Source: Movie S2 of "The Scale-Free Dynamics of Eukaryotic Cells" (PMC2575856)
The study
The authors record signals of energy metabolism over time in budding yeast (Saccharomyces cerevisiae) and in isolated guinea pig heart muscle cells, analyse how these signals vary across time scales, and ask whether similar mechanisms control them in the two systems.

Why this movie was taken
It is the yeast counterpart of a heart cell movie of the same natural signal. It shows a contiguous layer of living yeast, perfused with aerated phosphate-buffered saline, pH 7.4, with 5 mM glucose; no drug treatment is mentioned. In this yeast set-up, cells are attached to a poly-L-lysine-coated coverslip on a stage held at 30 °C. Imaging is by two-photon laser scanning microscopy with 740 nm excitation. The single blue channel is cell autofluorescence from NAD(P)H, the reduced form of the metabolic cofactors; brighter means more reduced NAD(P)H. One panel, 70 frames. The frame interval is not stated and no clock is printed. The caption gives a 3 µm scale bar, but none is evident in the first and last frames.

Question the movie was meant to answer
Does NAD(P)H autofluorescence in unstimulated yeast change over time, and how do individual cells, and regions within cells, compare with each other?

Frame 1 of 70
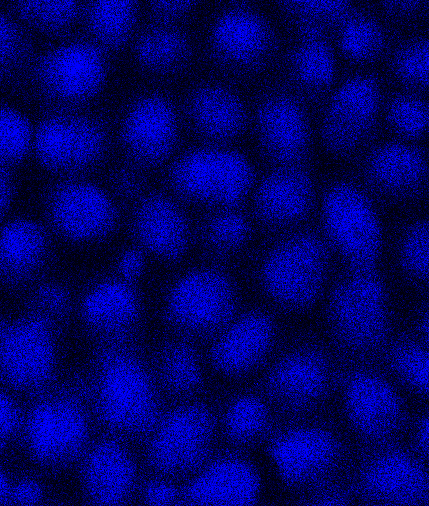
These are living budding yeast in a single layer, fed glucose and oxygen, and the light is their own NAD(P)H. Glycolysis and mitochondrial dehydrogenases load electrons onto NAD+; ethanol fermentation and the respiratory chain, which in this species uses simple NADH dehydrogenases instead of complex I, take them off again. NADPH, made largely by the pentose phosphate pathway, supplies the glutathione and thioredoxin antioxidant systems and adds to the same signal. Brightness therefore reports a balance between supply and removal, summed over cytosol and mitochondria. With glucose but no nitrogen source in the buffer, the cells are probably running energy metabolism with little growth. The experiment asks whether that balance fluctuates without any stimulus, and whether neighbours move together.

At the start, essentially every visible cell holds a reduced pool, so metabolism is supplying electrons across the layer. The cells differ, though: some round or oval cells are clearly brighter than their neighbours, and a small body touching a larger cell may be a bud. Differences in redox state could explain this, but so could cell size, mitochondrial content or depth in the focal plane. Within cells the signal is diffuse and no mitochondria are resolved; the fine grain is mostly photon noise. One frame cannot show whether the pool is steady or oscillating.

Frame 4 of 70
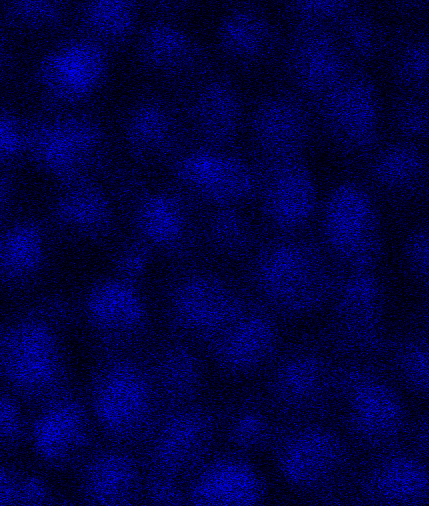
Nearly every cell loses NAD(P)H signal over these three intervals. If this is metabolic, electron removal by respiration, fermentation and NADPH-consuming reactions is outpacing supply, and the pool is becoming more oxidised across the layer. The fall is steepest in the first interval and then slows.

The cells do not fall identically. A round cell near the possible bud stays bright at first and fades an interval later, while the cell just above that bud dims early and then nearly holds. One bright cell near the margin of the imaged area keeps much of its signal. Cells therefore share a direction but differ in timing and depth, which suggests a common influence acting on individually set redox balances.

That influence could be a collective oxidation; in dense yeast, acetaldehyde released and taken up by cells can synchronise their glycolytic oscillations (PMC7661732). Two-photon bleaching or a focus shift could also dim everything, and the outlines do soften. Recovery in the same cells would argue against bleaching alone.

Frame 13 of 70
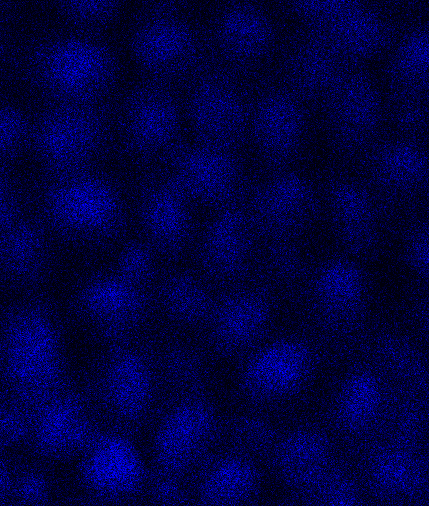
The layer's shared oxidation bottoms out near frame 9, midway through this interval, and NAD(P)H signal then recovers in some cells but not others. Irreversible bleaching alone cannot explain signal that returns, but fresh material entering the optical section could, because the cells are also moving.

Cells now diverge. Two round cells in the lower half brighten over the later frames and hold it, while the elongated cell and its large neighbour stay depressed. Another cell, bright at frame 4, nearly disappears, returns strongly by frame 11 and drops again. Electron supply probably overtakes removal at different times in different cells, with glycolytic flux and mitochondrial oxidation each able to tip the balance; total signal cannot separate them.

The cells also shift relative to one another, and their arrangement changes clearly across the interval. A large oval cell at the margin of the imaged area blurs into the cell below it around frames 9–11 before separating again, so its fading and partial return are not a clean redox cycle. Loosely held cells tilting or moving through the thin focal plane could produce much of this mosaic. The steadier gains in the two round cells are the better redox evidence, and even they are not secure.

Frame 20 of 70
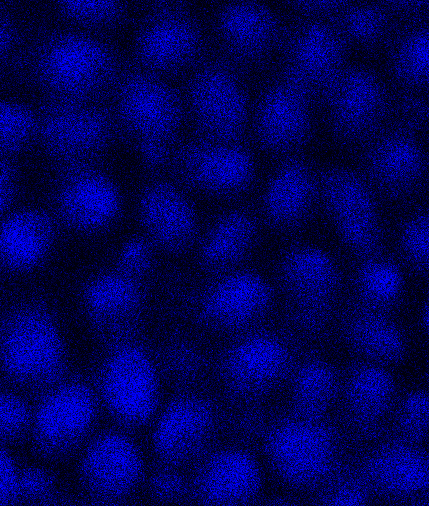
The layer swings back toward a higher NAD(P)H signal, in two steps. Most cells brighten over the first two frames, sag slightly to a shallow low at frame 18, begin to recover at frame 19, and then nearly all rise together by frame 20. Electron supply probably overtakes removal across the layer, either because glycolysis loads NAD+ faster or because respiration or NADPH use slows. This return argues against bleaching as the sole cause of the early fall.

Cells still keep their own timing. A cell at the margin of the imaged area brightens by frame 17, while many neighbours hold or dim, and climbs further. An elongated cell in the lower half gains strongly at the end, whereas the nearby round cell that was bright at frame 13 peaks early and ends little changed.

Such a joint rise fits metabolic coupling, and cell outlines stay soft during it, so it is not simply a return to sharp focus. However, the layer drifts slightly sideways during the strongest steps and cells are still changing places, so mechanical movement may contribute; unequal gains argue against a uniform change in excitation alone.

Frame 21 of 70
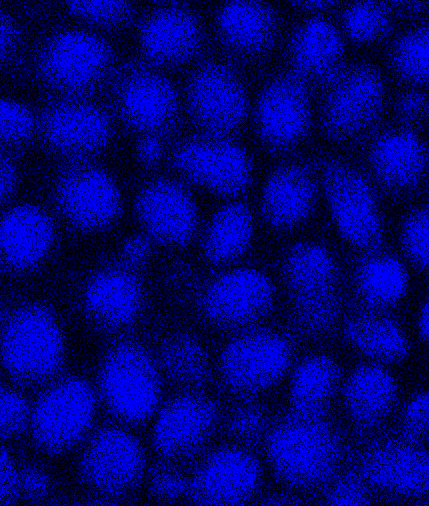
The layer's NAD(P)H pool keeps moving toward the reduced state, and the rise that began by frame 20 steepens in this single interval. Nearly every cell in the upper and right parts of the layer brightens strongly, including the elongated cell and its neighbours. Several cells in the lower left, already bright, gain little. If this is metabolic, cells with the most oxidised pools are catching up, probably as glycolytic supply outruns respiratory and NADPH-consuming removal, so the layer becomes more uniform.

Not every cell joins in: the small possible bud in the left half does not gain, while the cell below it brightens clearly.

A focus change is a serious alternative here. Cell borders sharpen together, and faint bodies between cells become distinct, as expected if the focal plane moved or tilted. Near-maximal display brightness could also hide gains in the brightest cells. The size of this jump therefore probably overstates the redox change.

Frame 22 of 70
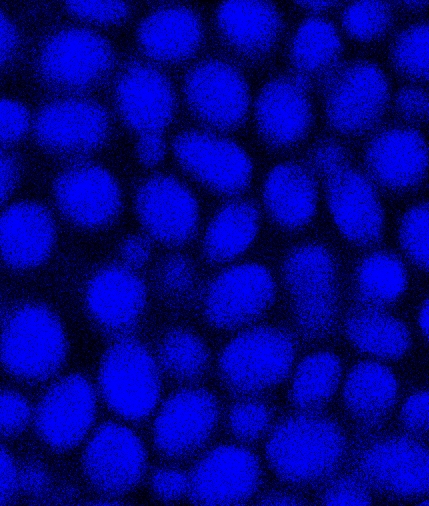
The layer's NAD(P)H signal rises again, but this step probably owes more to which depth of the cells is sampled than to a new burst of reduction. Cells in the middle and right of the layer brighten and look wider and sharper-edged, while several already bright cells on the left barely change. Small bodies also emerge together: one now joins the lower end of a cell in the upper part of the layer, like a bud on its mother, and another appears above the elongated cell on the right. Buds do not form in one coordinated step, so these were probably already present and came into the optical section.

A further shift toward reduced NAD(P)H, with supply still exceeding removal, may contribute, because gains also occur inside cell bodies. However, the last note's idea that oxidised cells were catching up now looks less secure, since a tilted focal plane would also produce this uneven gain.

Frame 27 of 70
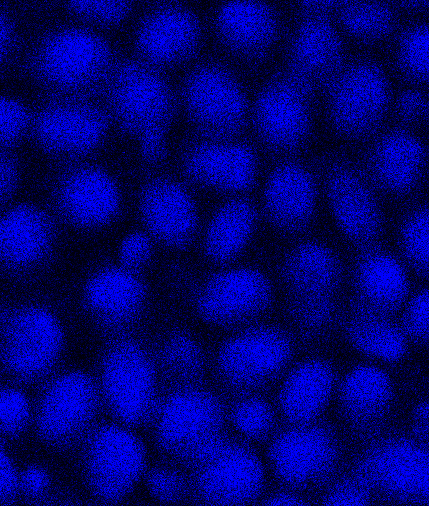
The layer's NAD(P)H signal peaks around frame 23, nearly holds through frame 24, then falls in almost every cell to frame 27. If this is metabolic, respiration, fermentation and NADPH use are again outpacing electron supply, making it a second collective swing toward oxidation after the early one.

The fall probably mixes two processes. At frame 25 the cells are sampled at a different depth: the small body above the elongated cell is lost, an oval cell in the middle of the layer changes outline, and cell borders soften across the layer. The possible bud on the left actually brightens while the cell it touches and most neighbours dim, and a small cell near the lower left edge becomes clearer. Between frames 26 and 27, many cells darken with less change in outline, which is better evidence for pool oxidation, but their borders still soften a little, so defocus isn't excluded.

Cells still differ: one in the lower part of the layer brightens at frame 26, then joins the decline. Neither a fixed period nor true synchrony is established yet.

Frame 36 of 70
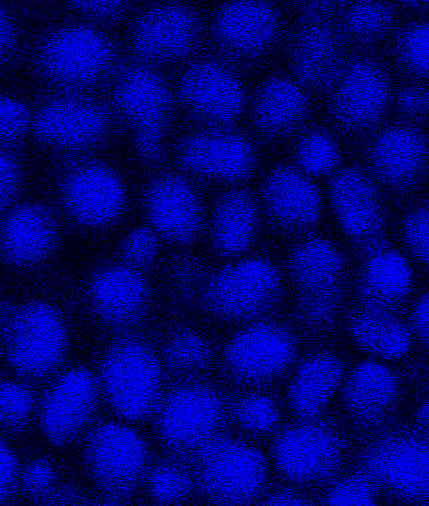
The layer's oxidation ends at a low around frame 28, then reverses, and by frame 36 most cells hold roughly as much NAD(P)H signal as at frame 27. The return is broken by a second, one-frame dip at frame 32, when nearly all cells lose signal again. If this is metabolic, electron supply overtakes removal, briefly loses ground, then gains again. The signal has now fallen and recovered more than once without any imposed stimulus, though the swings are uneven and don't establish a period.

Timing still varies between cells. Several in the lower left regain signal by frame 31, while the cell at the right of the upper layer lags until about frame 35. A round cell below the elongated one stays bright through the trough, so its redox balance, or its depth, buffers it from the common fall. A cell near the top ends dimmer than it began.

The small body above the elongated cell is back by frame 33 and stays. It is probably the same cell or bud re-entering the optical section, so depth changes still contribute; some neighbours also alter outline. Gains inside cells with steadier outlines are the better evidence for re-reduction.

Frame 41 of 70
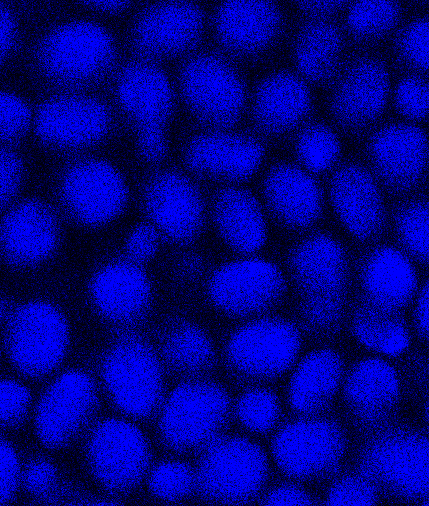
The layer's NAD(P)H pool ends more reduced than at frame 36, but it gets there through a brief dip. Nearly every cell loses signal at frame 37, every cell regains it at frame 38, and the layer climbs to a high around frame 40, after which the rise stalls. If this is metabolic, electron removal outpaces supply for about one frame before glycolytic and mitochondrial dehydrogenases refill the pool. Cells mostly keep their outlines through the dip, which argues against a large focus shift, but their borders are sharper after it than before, and so brief and widespread a loss could also be a drop in excitation.

Within one cell, beneath the round cell below the elongated one, a bright tip beside a dimmer body becomes distinct from frame 38. Total NAD(P)H signal cannot say whether this is a richer compartment, a bud, or cytoplasm next to a vacuole.

Cells again differ in depth: that round cell stays among the brightest throughout. At frame 41, two neighbours in the upper right diverge, one dimming while the small cell beside it brightens. That looks like independent redox control, but the small cell also sharpens and a cell mid-layer changes outline, so a shift in sampled depth is the likelier cause.

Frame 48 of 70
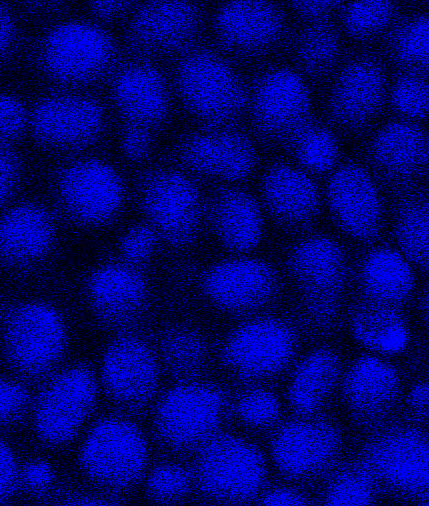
The layer's NAD(P)H signal reaches another high near frame 43, so the stall at frame 41 was only a pause. At frame 44 essentially every cell dims in a single step. Signal then holds, with small ups and downs, through frame 47, before nearly all cells lose it together at frame 48. If this is metabolic, respiration, fermentation and NADPH use outpace electron supply in two steps, giving another collective oxidation. Cell borders soften with both steps, most at frame 44, so a change in sampled depth must account for part of the loss.

The last step hits unequally: cells in the middle of the layer dim strongly, while the round cell below the elongated one stays relatively bright. A cell in the upper layer also retains more signal than its neighbours, but it extends toward the small cell below it as that cell shrinks, so sampled depth probably contributes there too.

Beneath that round cell, the bright tip persists beside a dim region. This could be cytoplasm next to a vacuole, or a bud or second cell overlapping its neighbour; without a mitochondrial marker, it can't be assigned to local redox differences.

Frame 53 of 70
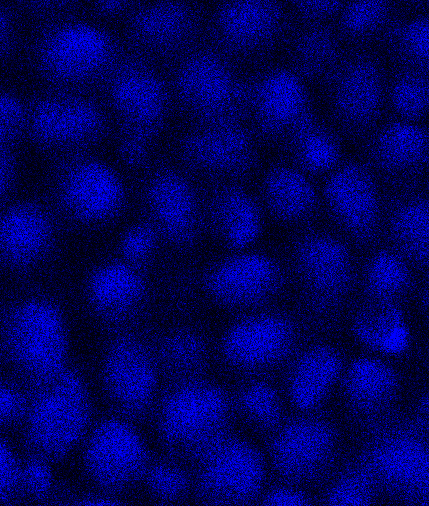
The layer's NAD(P)H pool keeps drifting toward the oxidised state, extending the fall seen at frame 48. The loss is modest at frame 49 and clear at frame 50, pauses with a partial rebound in some cells at frame 51, then resumes to a low at frame 53. If this is metabolic, respiration, fermentation and NADPH use still outpace electron supply, with one brief reversal.

The round cell below the elongated one no longer escapes: it dims, rebounds at frame 51, then fades and narrows. Its earlier resistance was therefore not a lasting buffered state, though its narrowing suggests a change in sampled depth. The bright tip beneath it persists, favouring a stable structural difference, perhaps a bud or overlapping cell, over a passing local redox event.

A round cell in the left half of the layer stays comparatively bright. Others soften, and two lower-left neighbours blur together, so defocus probably deepens the apparent oxidation.

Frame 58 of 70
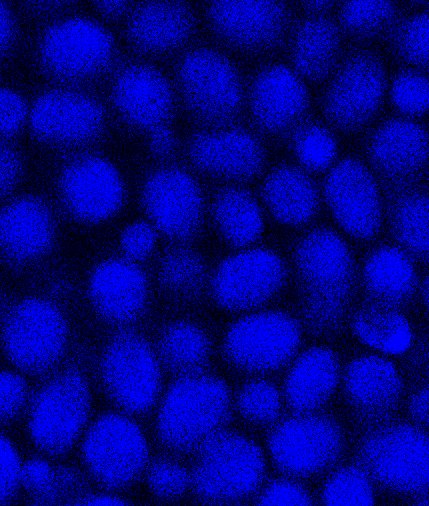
The layer's NAD(P)H pool continues toward oxidation until frames 55–56, so frame 53 was not the low point I took it for. Many cells then recover modestly at frame 57, and nearly all brighten sharply at frame 58. If this is metabolic, glycolytic and mitochondrial dehydrogenases now load electrons faster than respiration, fermentation and NADPH use remove them, in another collective re-reduction without a stimulus.

The size of the last step is less trustworthy. Cell borders sharpen together, the blurred lower-left neighbours separate, and faint bodies emerge mid-layer, so the optical section probably moved too. The gain at frame 57, with smaller outline changes, is the better redox evidence.

The round cell below the elongated one runs out of step: it stays bright through the trough, then dips at frame 57 as many others recover. The bright-tipped cell beneath now looks like one oval with a dim interior, favouring a vacuole, though an overlapping bud remains possible.

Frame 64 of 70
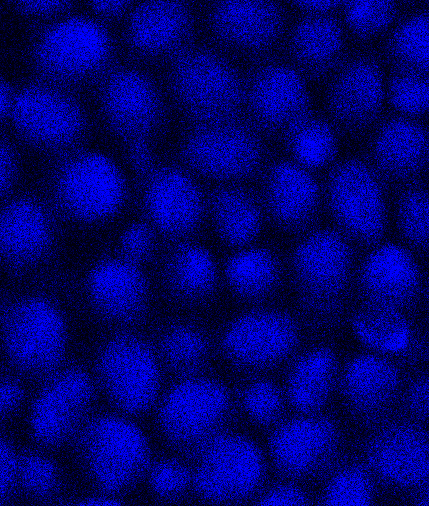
The layer's NAD(P)H signal finishes its rise at frame 59, stays high through frame 61, then falls in nearly every cell, modestly at frame 62 and steeply at frames 63 and 64. If this is metabolic, electron supply and removal nearly balance at the top before respiration, fermentation and NADPH use get ahead again. The flat top is weak evidence for a steady redox state, though: many cells reach the display's maximum, which hides any further change, and their borders are as sharp as at any time so far. The signal is therefore highest when the section cuts the cells most cleanly, so focus as well as redox state must shape this swing.

Cells lose signal unequally. A round cell in the left half and the round cell below the elongated one stay comparatively bright, while cells in the upper middle fade most.

One mid-layer pair looks like opposite redox responses at frame 64: a faint cell brightens as its oval neighbour dims. But the oval cell also shrinks abruptly, and an oval cell in the upper left tilts, so a change in sampled depth or cell position is likelier. Softer borders elsewhere suggest that defocus also deepens the apparent oxidation.

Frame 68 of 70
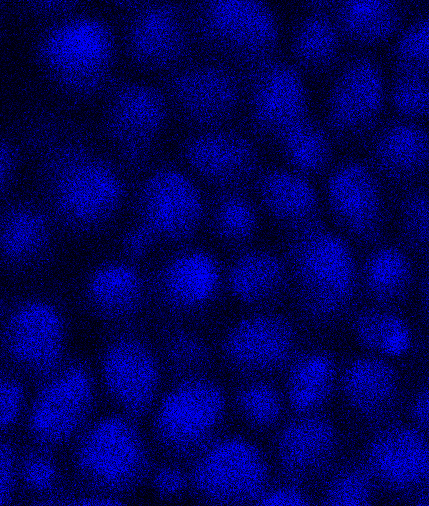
The layer's NAD(P)H signal continues to fall, with clear losses at frames 66 and 68 and a near pause between them. If this is metabolic, respiration, fermentation and NADPH use still outpace electron supply, though softening outlines suggest that defocus adds to the fall.

One large oval cell in the upper left loses virtually all its signal between frames 67 and 68. Redox oxidation is an unlikely sole cause, since the whole cell vanishes while its neighbours dim far less. The layer jumps slightly sideways in the same interval, and this cell had already tilted, so it most likely swung out of the optical section. The round cell below it also fades and blurs, so its earlier resistance wasn't lasting.

A round cell mid-layer moves the other way, brightening at frame 65 and holding while its neighbour declines. This could be independent redox control, but the cell also widens and its neighbour softens, so sampled depth remains a strong alternative. The bright tip below the round cell on the right persists, again favouring stable structure.

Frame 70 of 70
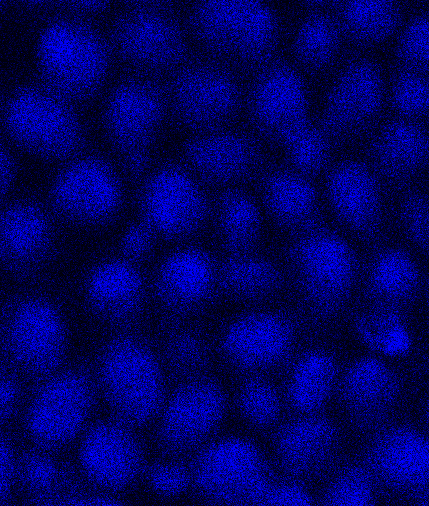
The fall gives way to a mixed state at frame 69, with NAD(P)H signal rising in some cells on the left while many others still dim slightly, and then most cells brighten a little together at frame 70. An oval cell mid-layer gains in both frames, whereas a large cell in the lower middle keeps dimming. Electron supply may be starting to recover, sooner in some cells than in others, but the step is small and some mid-layer cells change outline, so a shift in sampled depth probably contributes.

The oval cell in the upper left that vanished at frame 68 reappears faintly at frame 69 and strongly at frame 70. It left the optical section and came back, as a whole-cell redox swing this large is unlikely, and it shows how loosely some cells are held.

Across the movie, unstimulated yeast show repeated, largely shared swings in NAD(P)H signal, with cell-to-cell differences in timing and depth. Bright phases are also the phases with sharp cell borders, so movement and focus account for an unknown and possibly large share. The persistent bright tip looks structural, so redox differences within cells remain unresolved, as does any period.

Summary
Each yeast cell holds an NAD(P)H pool set by two opposing flows. Glycolysis, mitochondrial dehydrogenases and the pentose phosphate pathway supply electrons; respiration, fermentation and antioxidant or biosynthetic reactions remove them. Brightness reports the balance, summed over cytosol and mitochondria.

The layer's signal fell from frame 1 to a low near frame 9, then partly recovered. It sagged slightly around frame 18, rose to a high at frames 23–24, and fell to frame 28. It climbed again, with one-frame dips at frames 32 and 37, to a high at frame 43. A long, stepwise fall, starting with an abrupt step at frame 44, reached its low at frames 55–56. Recovery gave a high at frames 59–61, where many cells reach the display's maximum, followed by decline to frames 68–69 and a small, widespread rise at frame 70. If these changes are metabolic, the layer repeatedly became oxidised and re-reduced. But cell borders sharpen whenever the layer brightens strongly and soften as it dims, more than a pure change in brightness would produce. Cells also shifted relative to each other, most in about the first 20 frames. Focus and movement therefore contribute to every large swing.

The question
The movie answers this partly. NAD(P)H autofluorescence signal clearly changes without stimulation, and its returns (frames 20, 38, 57–59) rule out irreversible bleaching as the sole cause. How much is redox change remains uncertain. In the companion heart cell movie the signal rises and falls without the borders sharpening at the bright phases, which is what a redox change alone should look like; here signal and sharpness change together. The rises at frames 20 and 57, with little sharpening, are the better redox evidence.

Most cells rise and fall together, but differ in timing and depth: at frame 57 the round cell below the elongated one dims as many others recover. Some apparent divergence (frames 25, 41, 64 and 68) is probably depth change. Within cells, the signal is mostly diffuse; the persistent bright tip looks structural, so regional redox dynamics are not resolved. Other work attributes an oscillation of about 4 minutes in yeast to mitochondrial NAD(P)H (PMC6992908), but without a frame interval or a mitochondrial marker this movie can't test that period or source.

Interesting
First, the shared swings could mean that cells exchange a metabolite such as acetaldehyde, which couples glycolytic oscillations in other yeast preparations (PMC7661732), though perfusion should dilute it, or that they respond to common changes in oxygen or glucose. I have low confidence, since focus would also synchronise the signal. Varying flow rate and cell density, with a redox-insensitive reference dye and z-stacks, would test this.

Second, one cell at the right keeps a bright tip beside a dimmer interior, distinct from frame 38 to frame 70. The contrast is weaker at the bright, sharp high of frames 59–61 and stronger when the layer is dim and soft, as expected if the section passes through different parts of the cell, though display clipping adds to this. A vacuole excluding NAD(P)H is likely, but clustered mitochondria or an overlapping bud are possible. I am confident that the contrast persists, not of its cause. Vacuole and mitochondrial markers would decide.

Third, the possible bud in the left half failed to gain at frame 21 as the cell below brightened, then brightened at frame 25 as that cell dimmed. If they are connected, this could reflect different mitochondrial content, or slow exchange through the neck. Depth is the likelier cause, because the opposite responses come just when the optical section moves. A bud-neck marker with volumetric NAD(P)H lifetime imaging would test it.

